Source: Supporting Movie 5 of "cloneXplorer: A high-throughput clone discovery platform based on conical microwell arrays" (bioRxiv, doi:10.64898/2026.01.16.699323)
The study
The authors build an instrument combining an incubator, a microscope and a cell picker. It images cells held in arrays of conical microwells over days, so that chosen cells can be retrieved.

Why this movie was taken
It is part of testing whether the platform suits primary human cells. Freshly thawed human donor T cells (labelled "panT" in the frames) were exposed to Miltenyi TransAct, an anti-CD3/CD28 activation reagent, in AIM V medium with 5% human serum. Cells are loaded at random, so the starting number differs between microwells, and they settle to the microwell bottoms. By design, microwells are 65 µm wide at the bottom and spaced 130 µm centre to centre. The images appear to be transmitted-light brightfield, with no fluorescent marker indicated. The upper-right panel appears to be an enlarged view of part of the array; which part is not stated. Images are about 3 h apart; the printed clock runs from 2.1 to 130.2 h. Scale bar 200 µm (main view).

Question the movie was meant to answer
How does cell number change over time in individual microwells, and how similar is this from one microwell to another?

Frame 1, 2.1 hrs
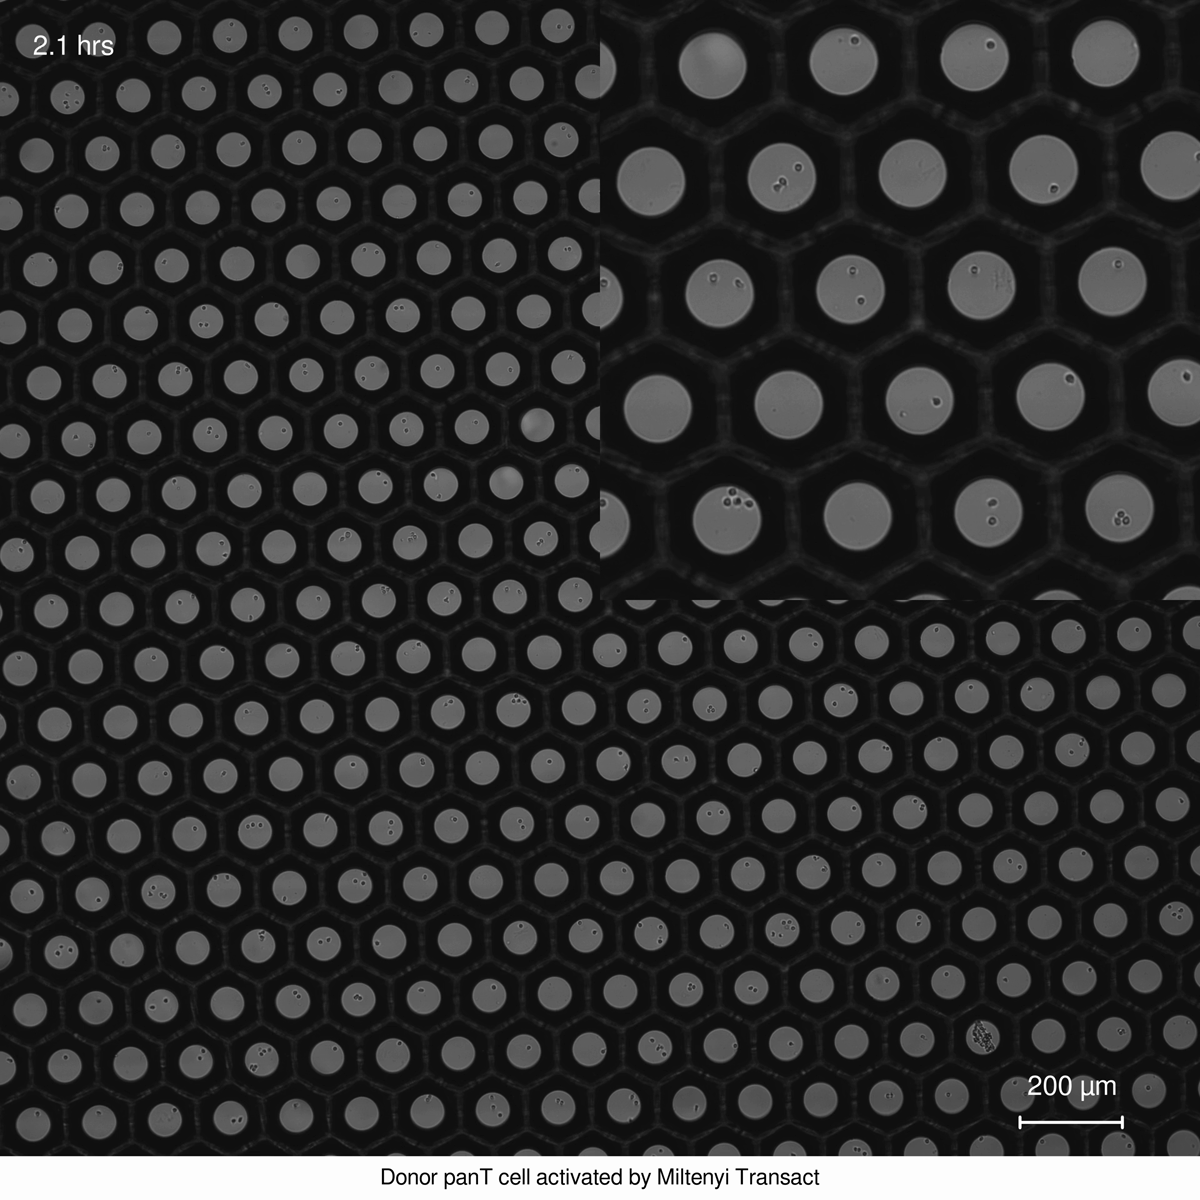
These are primary human T cells, presumably a mixed CD4 and CD8 population given the "panT" label, each small group confined to its own conical microwell. In blood most T cells are quiescent: small, with condensed chromatin and low metabolism. TransAct imitates an antigen-presenting cell by engaging CD3, which triggers T-cell receptor signalling, and CD28, which supplies costimulation. From other work, the cells then grow into blasts over about a day, make IL-2 and its high-affinity receptor, and usually first divide between roughly 24 and 48 h, then faster. Because the wells keep founders and descendants together, the experiment can ask whether each small group responds, when, and how strongly.

At 2.1 h the cells still look unactivated in form: small, mostly round and under about 10 µm across, as expected before growth has had time to occur. Random loading has left many wells empty and others with one to four cells, while one well toward the lower right holds a dense clump that could be cells or debris. The cells in some wells already touch, but settling alone could explain that. Signalling has probably begun, yet brightfield cannot show it, nor which cells are viable after thawing. These differing founder numbers are the baseline for judging later growth.

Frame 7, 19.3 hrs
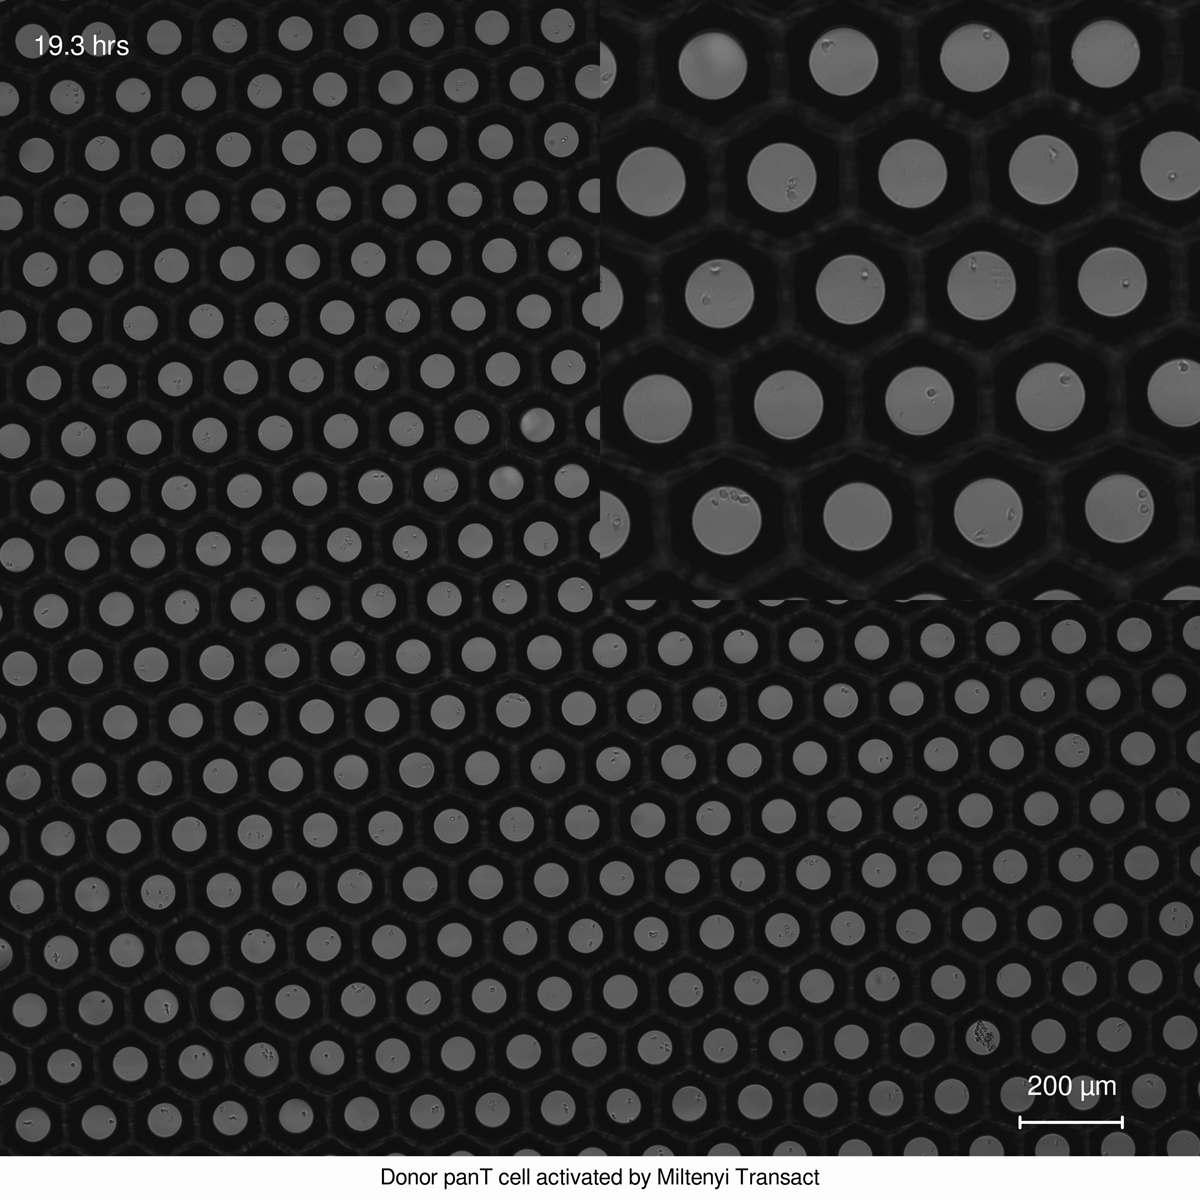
The T cells are now changing shape and moving but not yet multiplying, which fits the lag between receptor triggering and first division. Cells that began round become elongated, hooked or irregular from 4.8 h onward, which takes an active actin cortex, so most are alive and probably crawling. Change of place alone would not show this, because a loose raft of debris in one well also shifts by many micrometres between images. Empty wells remain empty.

The main change in number is loss. One of three founders in one enlarged well shrinks by 16.3 h and is gone at 19.3 h, and one of a pair elsewhere fades to a faint remnant. These cells probably died from freeze-thaw damage, so the founders that matter are fewer than the cells loaded.

Underneath, activated survivors are probably making IL-2 and its receptor and building the mass needed to enter the cell cycle. Clear blast enlargement is not yet evident, and motility alone does not prove activation, because unstimulated T cells can also crawl. The cells' paler look since 4.8 h is probably a focus change. The dense clump stays rigid and unchanged, making debris more likely.

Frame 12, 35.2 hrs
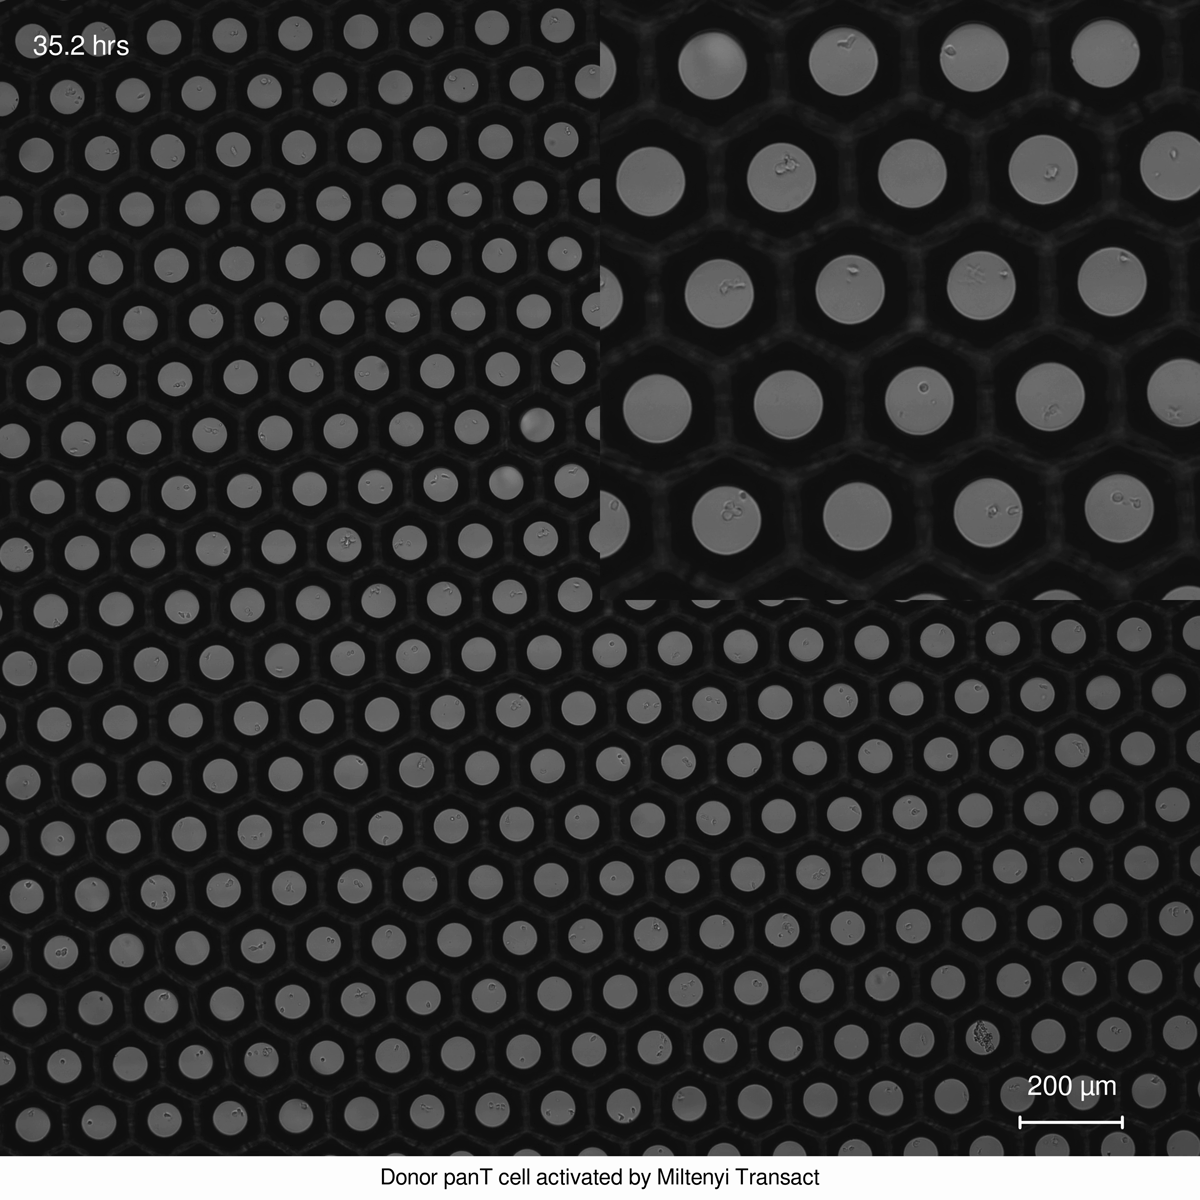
The T cells are beginning to grow into blasts and to touch one another, although multiplication has not begun. A lone founder, about the size it was at loading until 22.3 h, covers nearly twice the area by 35.2 h, and several other cells look broader. This is the expected build-up of mass before S phase, probably driven by CD28 and IL-2 signals, though spreading contributes.

Two cells apart at 19.3 h meet by 22.3 h and stay close as they change position. In another well, four cells lined along the edge disperse, and three of them are compact again by 35.2 h while a smaller, darker fourth stays apart. This fits activation-induced adhesion, known from other work to use LFA-1 binding ICAM-1 (PMC10886500), which could help neighbours share IL-2. Repeated chance encounters in so small a well remain possible.

Responses differ. One lone cell stays small and round, shifting place without changing shape, while another lone cell stretches and crawls. The small dark fourth cell and a founder shrunk to a speck in another well have probably dropped out. Subset, prior activation history or thaw damage could explain this. No well clearly gains a cell, still within the expected 24–48 h window.

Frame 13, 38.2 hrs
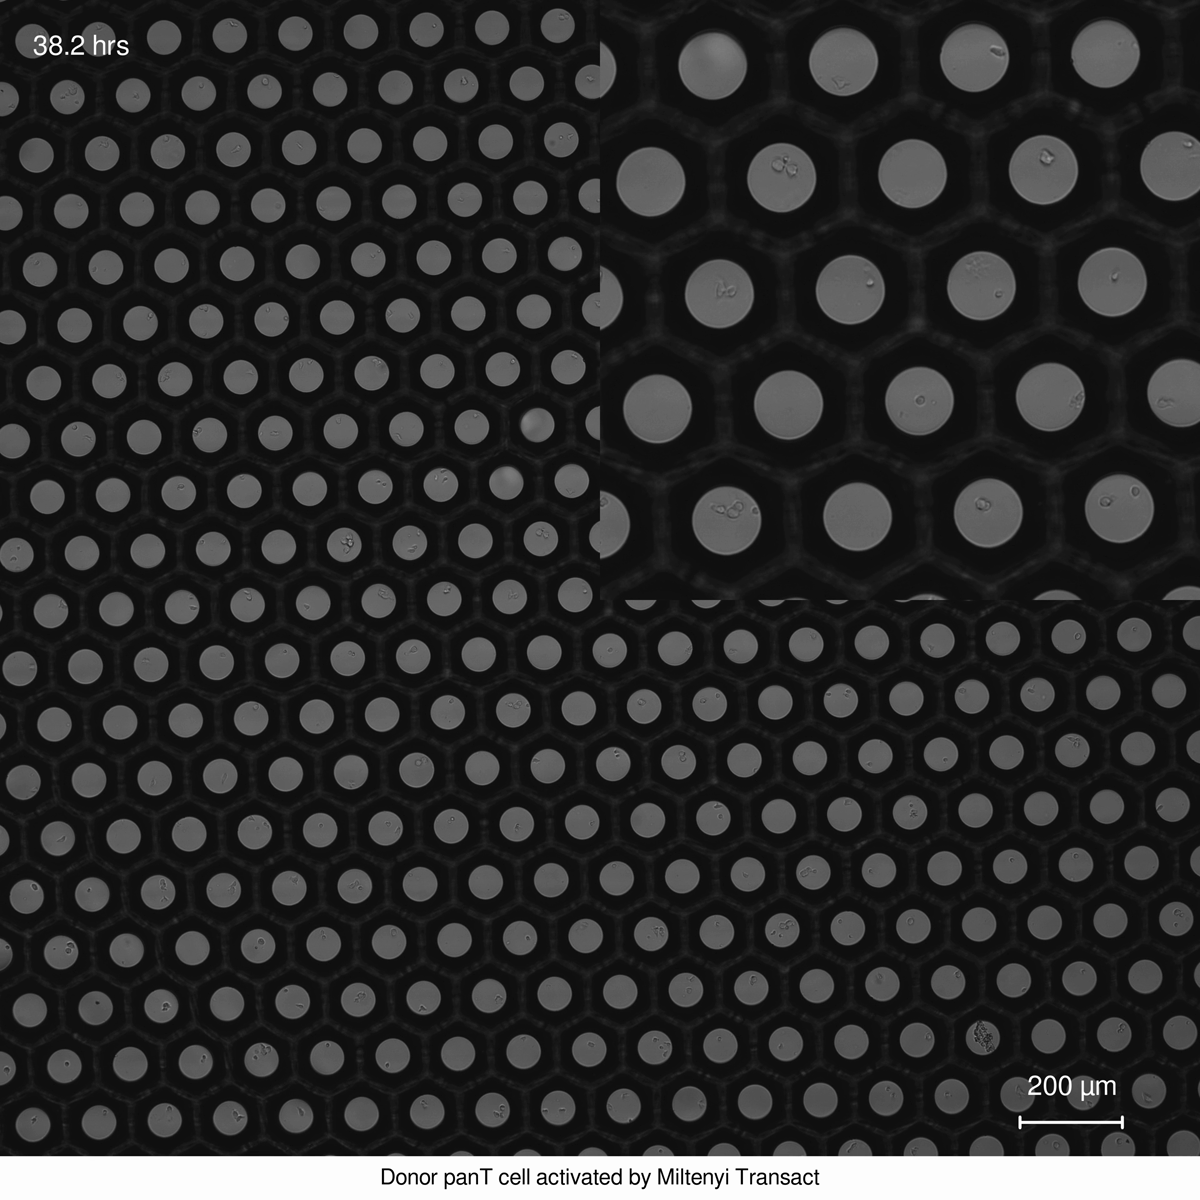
The T cells are still in the growth and contact phase, with no clear division in these 3 h. In one enlarged well, a compact cluster of three or four loosens into broader, separate cells. Two neighbours pull apart in another well, while a separated pair becomes one compact body, probably cells overlapping. The adhesions are therefore short-lived and remade, as expected of motile cells rather than a fixed clump.

The lone round cell described earlier has shifted about 13 µm while the specks in its well stayed put. The specks are stuck to the floor, so this shows only that the cell is not; a loose round cell could be carried as far, and because it keeps the same round outline, active crawling is unproven here. It remains roughly 8 µm across, whereas the largest cells elsewhere approach 12–14 µm, consistent with blasts. IL-2 signalling and mTOR-driven growth are probably preparing these larger cells for S phase, but brightfield cannot show this. Overlap also makes counts uncertain, so an early division could be missed.

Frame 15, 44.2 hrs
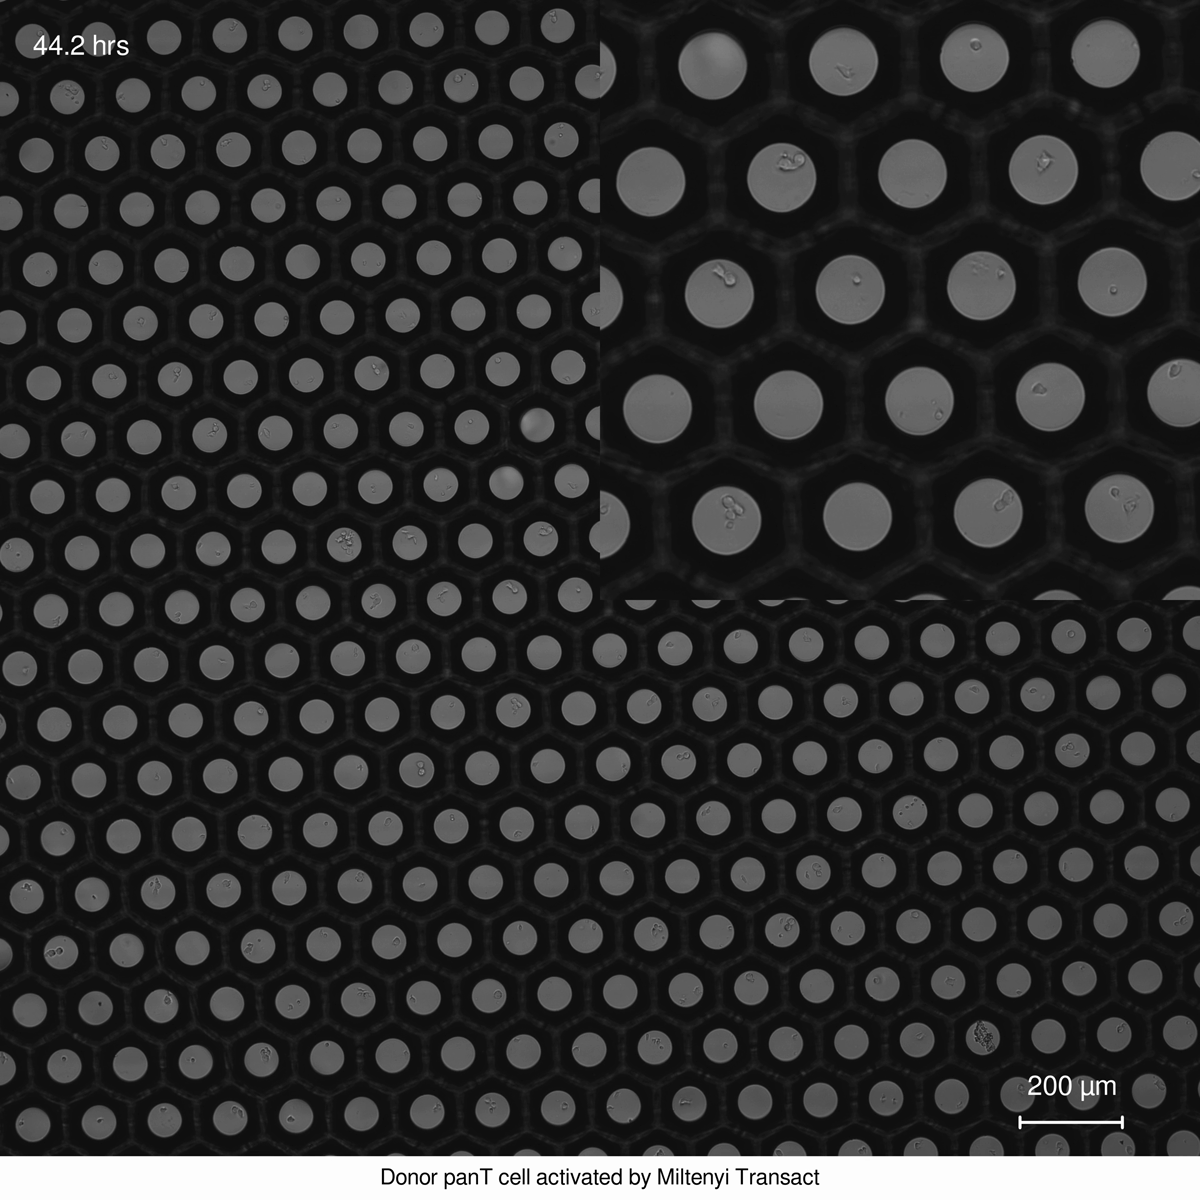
The T cells remain in a growing, pre-expansion phase at 44.2 h, with a few possible but unproven first divisions. The lone founder that was enlarging at 35.2 h now covers about two and a half times its area at 22 h and has a ruffled, pointed outline, as a blast nearing division would. Other lone cells shift more than 20 µm in a 3 h step, and one crosses from its well's edge past the centre while changing from irregular to smoother, so it is probably crawling. The small round cell whose well holds specks fixed to the floor loses its roundness by 41.2 h and becomes pointed. That change of form is better evidence than its changing position that it is alive and motile, yet it has not grown.

In one enlarged well, a compact body lengthens by 41.2 h and looks like a touching doublet at 44.2 h. That well held two cells before they overlapped at 38.2 h, so they have most likely slid apart again rather than divided. A neighbouring group of three or four rearranges from a tight cluster into a chain without clearly gaining cells. Responders are probably now in S phase or nearing mitosis, driven by IL-2 and CD28 signals. A lasting rise in count would settle this.

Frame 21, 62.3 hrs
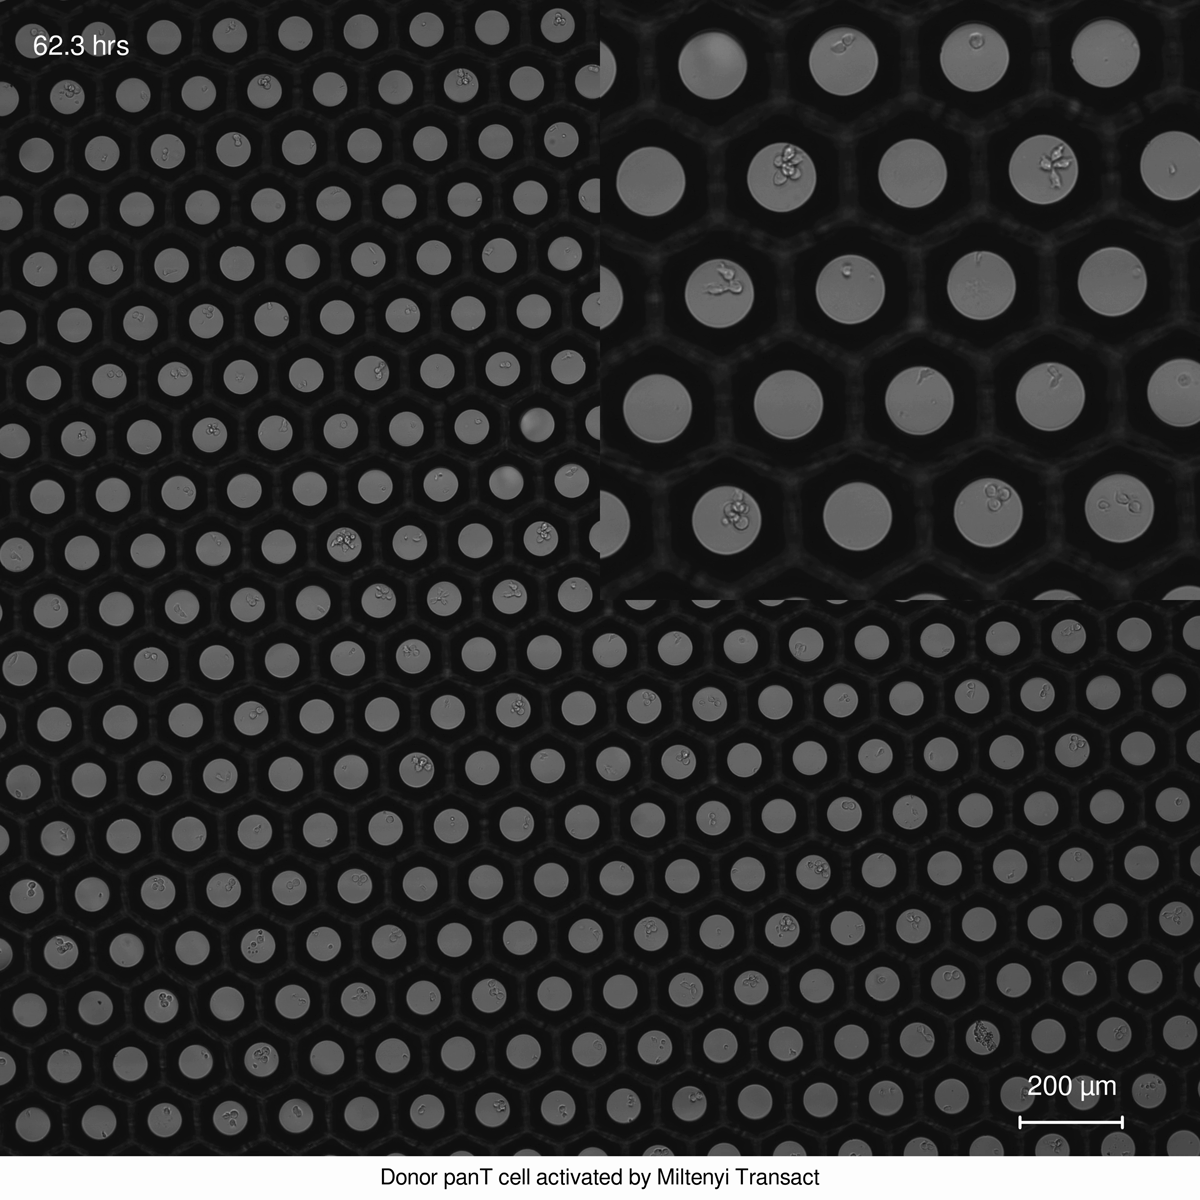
The responding T cells have now entered clonal expansion: the lasting rise in count that was missing at 44.2 h has appeared. The clearest enlarged well follows one founder. It rounds up at about 14 µm at 47.2 h, is two cells by 50.2 h, two rounded cells at 59.3 h, and four smaller, pointed cells at 62.3 h. Rounding followed by doubling fits mitosis, in which the cortex stiffens and adhesion loosens, and both sisters divided within the same 3 h. The second cycle therefore took 9–15 h, much shorter than the delay of about 48 h before the first. A neighbouring group grows from two or three to about six. Elsewhere one founder swells to about 15 µm by 56.3 h and is two cells at 59.3 h, and another lone cell has divided by 62.3 h, so first divisions are staggered.

The daughters remain large, so growth, probably sustained by IL-2, is keeping pace with division.

Other founders fail. One lone crawler rounds up with dark blebs at 53–59 h and is a pale, granular ghost by 62.3 h, and a small lone cell abruptly loses its contrast between 56.3 and 59.3 h. Both have probably died. Several other lone cells stay single, perhaps slower or weakly stimulated. The dense clump is unchanged, supporting debris.

